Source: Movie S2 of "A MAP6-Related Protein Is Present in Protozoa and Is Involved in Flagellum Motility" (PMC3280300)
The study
The authors examine TbSAXO, a protein picked up in a proteomic analysis of flagellar proteins of the parasite T. brucei. They ask where it sits, whether it acts on microtubules, and what happens to the cells when its expression is lowered by tetracycline-inducible RNA interference (RNAi).

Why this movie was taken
It is a close-up comparison of single live procyclic-form cells. A wild-type (parental) cell is shown first, followed by a TbSAXO RNAi cell after 72 h of induction. The clips run one after the other; the file opens with a title card reading "Motility test" and "Wildtype". Cells were washed in PBS and filmed by phase contrast, with no fluorescent marker; the methods give a 100× lens (NA 1.4) for flagellum motility. Scale bar 5 µm. The methods mention recordings of 35 s or 184 s, but which applies here, the frame interval and the playback speed are not clearly stated. No clock is visible in the two frames checked.

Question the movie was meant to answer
How does the flagellum beat in an induced TbSAXO RNAi cell compared with a wild-type cell?

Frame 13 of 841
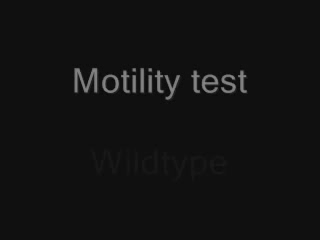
The system is the procyclic trypanosome, the insect-midgut form of *T. brucei*, a slender cell that swims with a single flagellum. From other work, this flagellum leaves a pocket near the posterior end and runs forward along the body, held by the flagellum attachment zone, with a short free tip at the anterior. Inside, dyneins slide the doublets of a 9+2 axoneme, and the regulated sliding becomes bending; a paraflagellar rod runs alongside. Waves normally start at the tip and travel toward the base, pulling the cell forward flagellum-first, while occasional base-to-tip waves help it reorient. Because the flagellum is attached, each bend also twists the body, which is stiffened by a corset of subpellicular microtubules.

The experiment asks whether this beat changes when TbSAXO is depleted. Tetracycline induces double-stranded RNA that destroys its mRNA; 72 h should span several divisions, so many flagella will probably have been built with little of the protein. Wave direction, amplitude, regularity and propagation along the flagellum are the things to compare.

No cell is visible yet: the card announces the motility test, with "Wildtype" barely readable, so the parental beat comes first as the reference and its state cannot yet be judged.

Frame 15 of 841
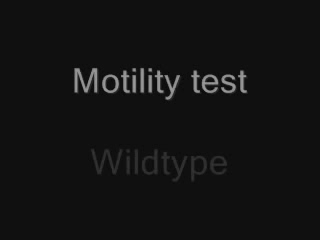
The trypanosome has still not appeared, so nothing about its beat can be read over this interval. The card's "Wildtype" label is now clearly legible, which confirms that the first cell will be the parental one, with its normal supply of TbSAXO.

That cell sets the baseline for a single flagellum, but one cell cannot show how much the beat varies among parental cells. Trypanosomes are known to switch between tip-to-base and base-to-tip waves and to pause, so a brief reversal or stall in the wild type would not by itself signal a defect. The more telling features will be whether bends keep forming regularly and whether each one travels the length of the attached flagellum. Because playback speed is not stated, beat frequency in hertz cannot be taken from the movie.

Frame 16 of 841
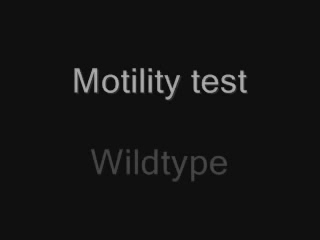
No trypanosome is in view yet, so this interval says nothing about how the parental flagellum beats; only the title card announcing the wild-type cell has brightened.

One point to carry into the comparison is what kind of defect would be plausible. From other work, SAXO proteins are related to the mammalian MAP6 family, whose members bind and stabilise microtubules. If TbSAXO acts this way on the axoneme, its loss would probably not remove the dynein motors themselves. It might instead change how the doublets resist or transmit bending, so an induced cell could still beat but with poorly formed or poorly propagated waves. That is a guess: a stalled flagellum could also come from indirect damage to axoneme assembly, and phase contrast of the whole cell cannot separate these causes.

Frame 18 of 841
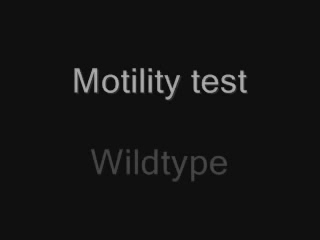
The trypanosome is still not in view and only the wild-type title continues to fade in, so this interval gives no evidence about the parental flagellum or how it beats.

One condition will matter once the cell appears. Dynein needs a steady supply of ATP, which procyclic cells are known to make largely from proline and glucose, and the cells here were washed in PBS, which normally contains neither. A beat that slows could therefore reflect falling energy reserves rather than an axonemal fault. If the wild-type cell was handled in the same way and still sends regular bends along its flagellum, the wash alone would be a less likely cause of any failure in the induced cell, though differences in time spent in PBS or in the health of the individual cell would remain possible.

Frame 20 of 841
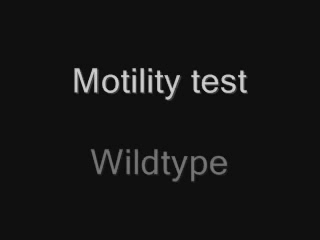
No trypanosome has appeared yet, so the parental flagellum's beat still cannot be judged; only the wild-type title is still fading in.

One thing to check when each cell comes into view is its cell-cycle stage. From other work, a trypanosome preparing to divide keeps its old flagellum and builds a new one alongside, so it carries two beating flagella of different ages. In an RNAi cell, the old flagellum could retain protein assembled earlier, whereas the new one is built from the depleted pool. A fair comparison would therefore set a cell with one flagellum against another at the same stage, because a short, growing flagellum could beat differently even with normal TbSAXO.

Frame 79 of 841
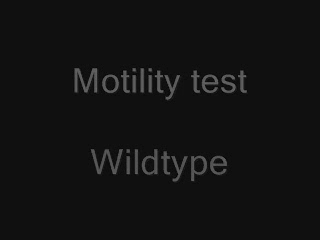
The parental trypanosome is still not in view, so its flagellar beat remains unread; the wild-type title is now fading out, which suggests the cell will appear soon.

How the cell moves will need reading separately from how its flagellum beats. At a trypanosome's size, viscosity overwhelms inertia, so the cell cannot coast: forward movement stops almost as soon as the waves do, and it depends on each wave travelling in a consistent direction. A flagellum that bends vigorously but without steady propagation could therefore shake the body without carrying it anywhere. The reverse caution also applies, because a cell stuck to the glass or confined under a coverslip could stay in place with a normal beat. The bends passing along the flagellum are thus better evidence about the axoneme than the distance swum.

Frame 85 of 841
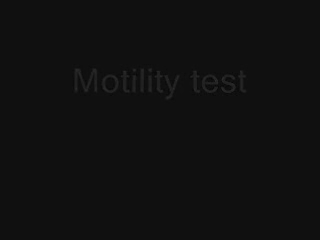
The parental trypanosome has still not appeared, so this interval adds nothing about its beat; the wild-type title has almost gone.

When the cell comes into view, its two ends must be told apart before any wave can be given a direction. In procyclic cells the anterior end is known to taper into the free flagellar tip, while the flagellum emerges from its pocket toward the posterior, so a bend starting at the thin tip and moving toward the body would be the usual tip-to-base wave. Phase contrast flattens a beat that is three-dimensional in trypanosomes, because the attached flagellum follows a helical path around the body. A bend that fades partway along could therefore have stalled in the axoneme, or simply turned out of the focal plane as the cell rolled, and only repeated loss at the same place would favour a real stall.

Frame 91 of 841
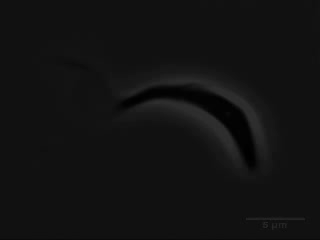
The parental trypanosome is now in view, and its polarity can be read. The body tapers toward a faint, thin filament that arcs several micrometres beyond it, most likely the free flagellar tip and so the anterior end; the thicker, blunter end would then be the posterior, near which the flagellar pocket normally lies. A usual tip-to-base wave should therefore start in that filament and run back along the body.

The cell body, roughly 15 µm along its curve without the filament, is bowed into a single smooth arc. The axoneme is probably imposing some of this curve through its attachment, although the corset gives procyclic cells a naturally curved shape too. A small ridge on the convex side at mid-body is probably the attached flagellum seen in profile. Only one flagellum is evident, but a short new one lying against the body could be missed. The cell is still fading in, so wave direction cannot yet be judged.

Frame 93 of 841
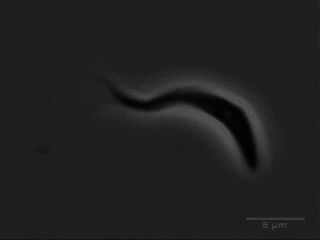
The parental trypanosome is beating: within two frames its anterior half has gone from part of a single arc to an S, with a new bend of opposite curvature in the tapering region and the thin end lifted beyond it. The posterior end has hardly moved, so the anterior bend reflects active shape change rather than drift or rotation of the whole cell. Dynein-driven sliding has probably bent the axoneme there, and its attachment has carried the slender anterior body along.

The posterior half keeps its curve, so that arc may be the body's own shape rather than part of the wave. The thicker posterior, with more corset microtubules to bend, would also be expected to yield less. The mid-body ridge is less distinct than before, as attached flagellum might be when the neighbouring body bends. Two positions cannot show which way the new bend is travelling.

The distal filament is no longer distinct, probably because it left focus or moved too fast to register.

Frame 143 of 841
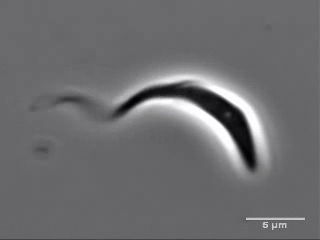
The parental trypanosome keeps beating without travelling: its flagellum still bends the anterior body and the filament beyond it, while the posterior half holds its earlier position and curve. A pale spot in that half, perhaps a vacuole or the flagellar pocket, has not shifted either, so this part is probably not rolling and may be stuck to the glass. The axoneme's work would then go into bending the anterior rather than propelling the cell.

The free flagellum is now clearly resolved for several micrometres, confirming the polarity. It and the anterior body pass in and out of focus, as expected of a three-dimensional beat; faint doubling near the tip is probably motion blur or frame blending, not a second flagellum. Similar shapes recur, so the beat is sustained, and in successive frames a trough shifts from the free flagellum onto the slender anterior body while a new one forms behind it. The beat therefore appears to run tip to base, the usual forward-swimming direction in trypanosomes. The unchanging posterior arc looks like a lasting body shape. The mid-body ridge persists, consistent with attached flagellum seen in profile.

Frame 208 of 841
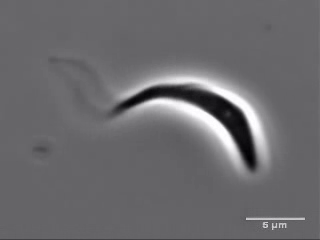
The parental trypanosome sustains its beat, and its bends still run tip to base. Within one beat, a crest forms at the thin anterior end just behind a trough in the attached region. Both then shift toward the posterior, and the trough flattens as it nears mid-body, leaving the single arc seen now. Dynein-driven sliding is probably being switched on in turn along the axoneme from the distal end. The bend probably fades because the thicker, corset-stiffened body resists it, although it may also turn out of the focal plane. A beat spans only about seven frames, so undersampling could mislead, but the successive positions agree.

The posterior and its pale spot are still in place, so the cell remains probably anchored. The beat keeps a similar amplitude, with no sign of failing energy in PBS. The free flagellum's two faint traces are probably blended frames, since it is single at other phases. The mid-body ridge is flatter now and varies with the beat, as attached flagellum would.

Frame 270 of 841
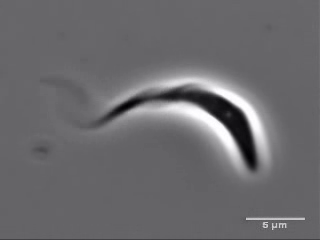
The parental flagellum is still sending bends from tip to base, and its state is essentially unchanged many beats later. Over one beat, a bend in the free flagellum moves onto the slender anterior body while a second of the same sense forms about 5-6 µm behind it, toward the tip. The leading bend then flattens before mid-body as its successor advances. The axoneme therefore holds more than one bend at once, probably because dynein activity alternates between opposing doublets and that switching travels proximally. Bend size is much as before, so PBS is not visibly exhausting the ATP supply.

The posterior and its pale spot remain fixed, still consistent with anchoring. The mid-body ridge stays in one place while its outline sharpens and flattens with each beat, so it may mark where the attached flagellum crosses the body's edge. The paler band beside the narrowed anterior could be flagellum in profile or blended frames.

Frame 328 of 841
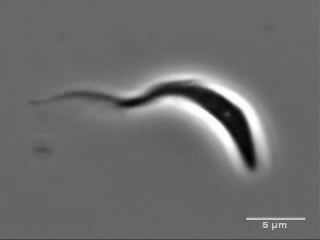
The parental flagellum keeps its regular tip-to-base beat, so after many more cycles the reference state is unchanged. Within a cycle, a trough at the base of the free flagellum moves onto the slender anterior body with the next opposite bend following behind it, then flattens before mid-body as before. Recurrence of nearly the same shapes about six to eight frames apart suggests that dynein switching remains fairly well timed, with no sign of fatigue in PBS.

The whole flagellar tip now lies near focus, giving a cell about 23 µm long along its curve, of which roughly 7 µm is free flagellum or very thin anterior body. Neighbouring troughs still lie about 5 µm apart in a straight line, somewhat more along the curved flagellum, as in earlier beats. The axoneme thus carries alternating bends smoothly across the free-to-attached transition, a useful benchmark for the induced cell. The posterior stays fixed, still consistent with anchoring.

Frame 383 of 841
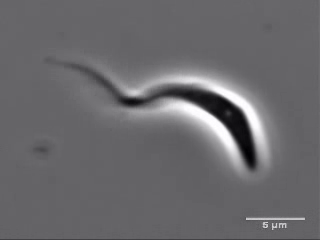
The parental flagellum is still beating tip to base, and the cycles compared here repeat more faithfully on the anterior body than in the free flagellum. A trough forms in the free flagellum, moves about 4 µm onto the slender anterior body with a crest following behind it, and the preceding trough flattens before mid-body. One cycle later, a trough sits at nearly the same place on the anterior body, yet the free flagellum beyond it is now straighter and swung farther toward the convex side, where earlier it curled over. The distal end, with no body attached, is probably freer to vary or to turn out of plane, although sampling at a slightly different phase could contribute. Some variation at the tip is therefore normal and would not by itself mark a defect in the induced cell.

The rhythm is not perfect either: around frame 340 a trough lingers in the free flagellum for about four frames before moving on, perhaps a brief hesitation in dynein switching, though uneven sampling could look the same. The faint second trace of the free flagellum suggests frame blending, so no fast stroke should be inferred. The posterior remains fixed, and the beat shows no sign of weakening.

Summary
The procyclic trypanosome bends its body with one flagellum, attached along the cell and free at the anterior end. In other work, dyneins slide the axonemal doublets, and controlled switching of that sliding sends bends along the flagellum, normally from tip to base (PMC9536576).

The parental cell is fading in at frame 91 and is shown until about frame 419. Its bends form in the free flagellum, pass onto the slender anterior body about 5 µm apart and flatten before the thicker mid-body. Cycles last about six to eight frames, and bend size does not decline. The posterior and its pale spot stay in place, so this cell is probably anchored, and its beat bends the anterior rather than carrying it forward.

A second card announces the TbSAXO RNAi cell, induced for 72 h, which is shown from about frame 511 to the end. Its flagellum still moves, but without a steady rhythm. It holds a hooked shape through much of frames 535–557, then bends and swings in irregular bursts, and lingers again around frames 611–665 and 717–773. The body rocks and swings, and the anterior passes far out of focus, while the posterior end wanders only about 4 µm. Without a known frame interval, frequency in hertz is unavailable.

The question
In these two cells the beat differs clearly. The parental anterior beats rhythmically: about 60% of its brightness fluctuation falls at periods of 5.5–8.5 frames. In the induced cell only about 10% does, and most of the change is slower than 20 frames. The induced flagellum forms strong bends, sometimes hooks, so its motors are not simply off; what is lost is regular formation and propagation. At least one bend still travels toward the base, moving about 3 µm between frames 557 and 567, more slowly than the parental bends, which move at roughly 0.7 µm per frame. This comparison assumes that both clips play at the same rate. The direction of most later bends cannot be read, because the anterior leaves focus.

The authors' companion mobility movie agrees at population scale: a parental cell swims about 90 µm in 32 frames, whereas induced cells stay near one place, the farthest shifting about 30 µm in 400 frames. One close-up cell per condition cannot show how common the irregular beat is. TbSAXO is reported to be an axoneme-associated, microtubule-stabilising protein needed for motility (PMC3555736), but phase contrast cannot show whether its loss alters doublet stiffness, dynein control or assembly.

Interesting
First, the induced flagellum holds strong bends for many frames. Loss of TbSAXO may leave bends that form but are not released or passed on, or the cell may be unwell. I am confident about the lingering, less so about its cause. High-speed filming of many induced and uninduced cells, with re-expression of TbSAXO, and of ATP-reactivated, detergent-extracted flagella would separate an axonemal fault from poor health.

Second, parental bends fade before mid-body. The thicker, corset-stiffened body may resist them, or they may turn out of plane. I am confident about the fading in projection, less so about its cause. Fast three-dimensional imaging, combined with measurements of local stiffness, could separate these.

Third, the parental cell beats regularly without moving away, although other parental cells swim freely in the companion movie. Anchoring of the posterior to the glass is therefore likely, and its waveform may not be that of a free swimmer; the induced cell, whose body rocks, may be held less firmly. Comparing both kinds of cell under the same optical trap would remove that difference.

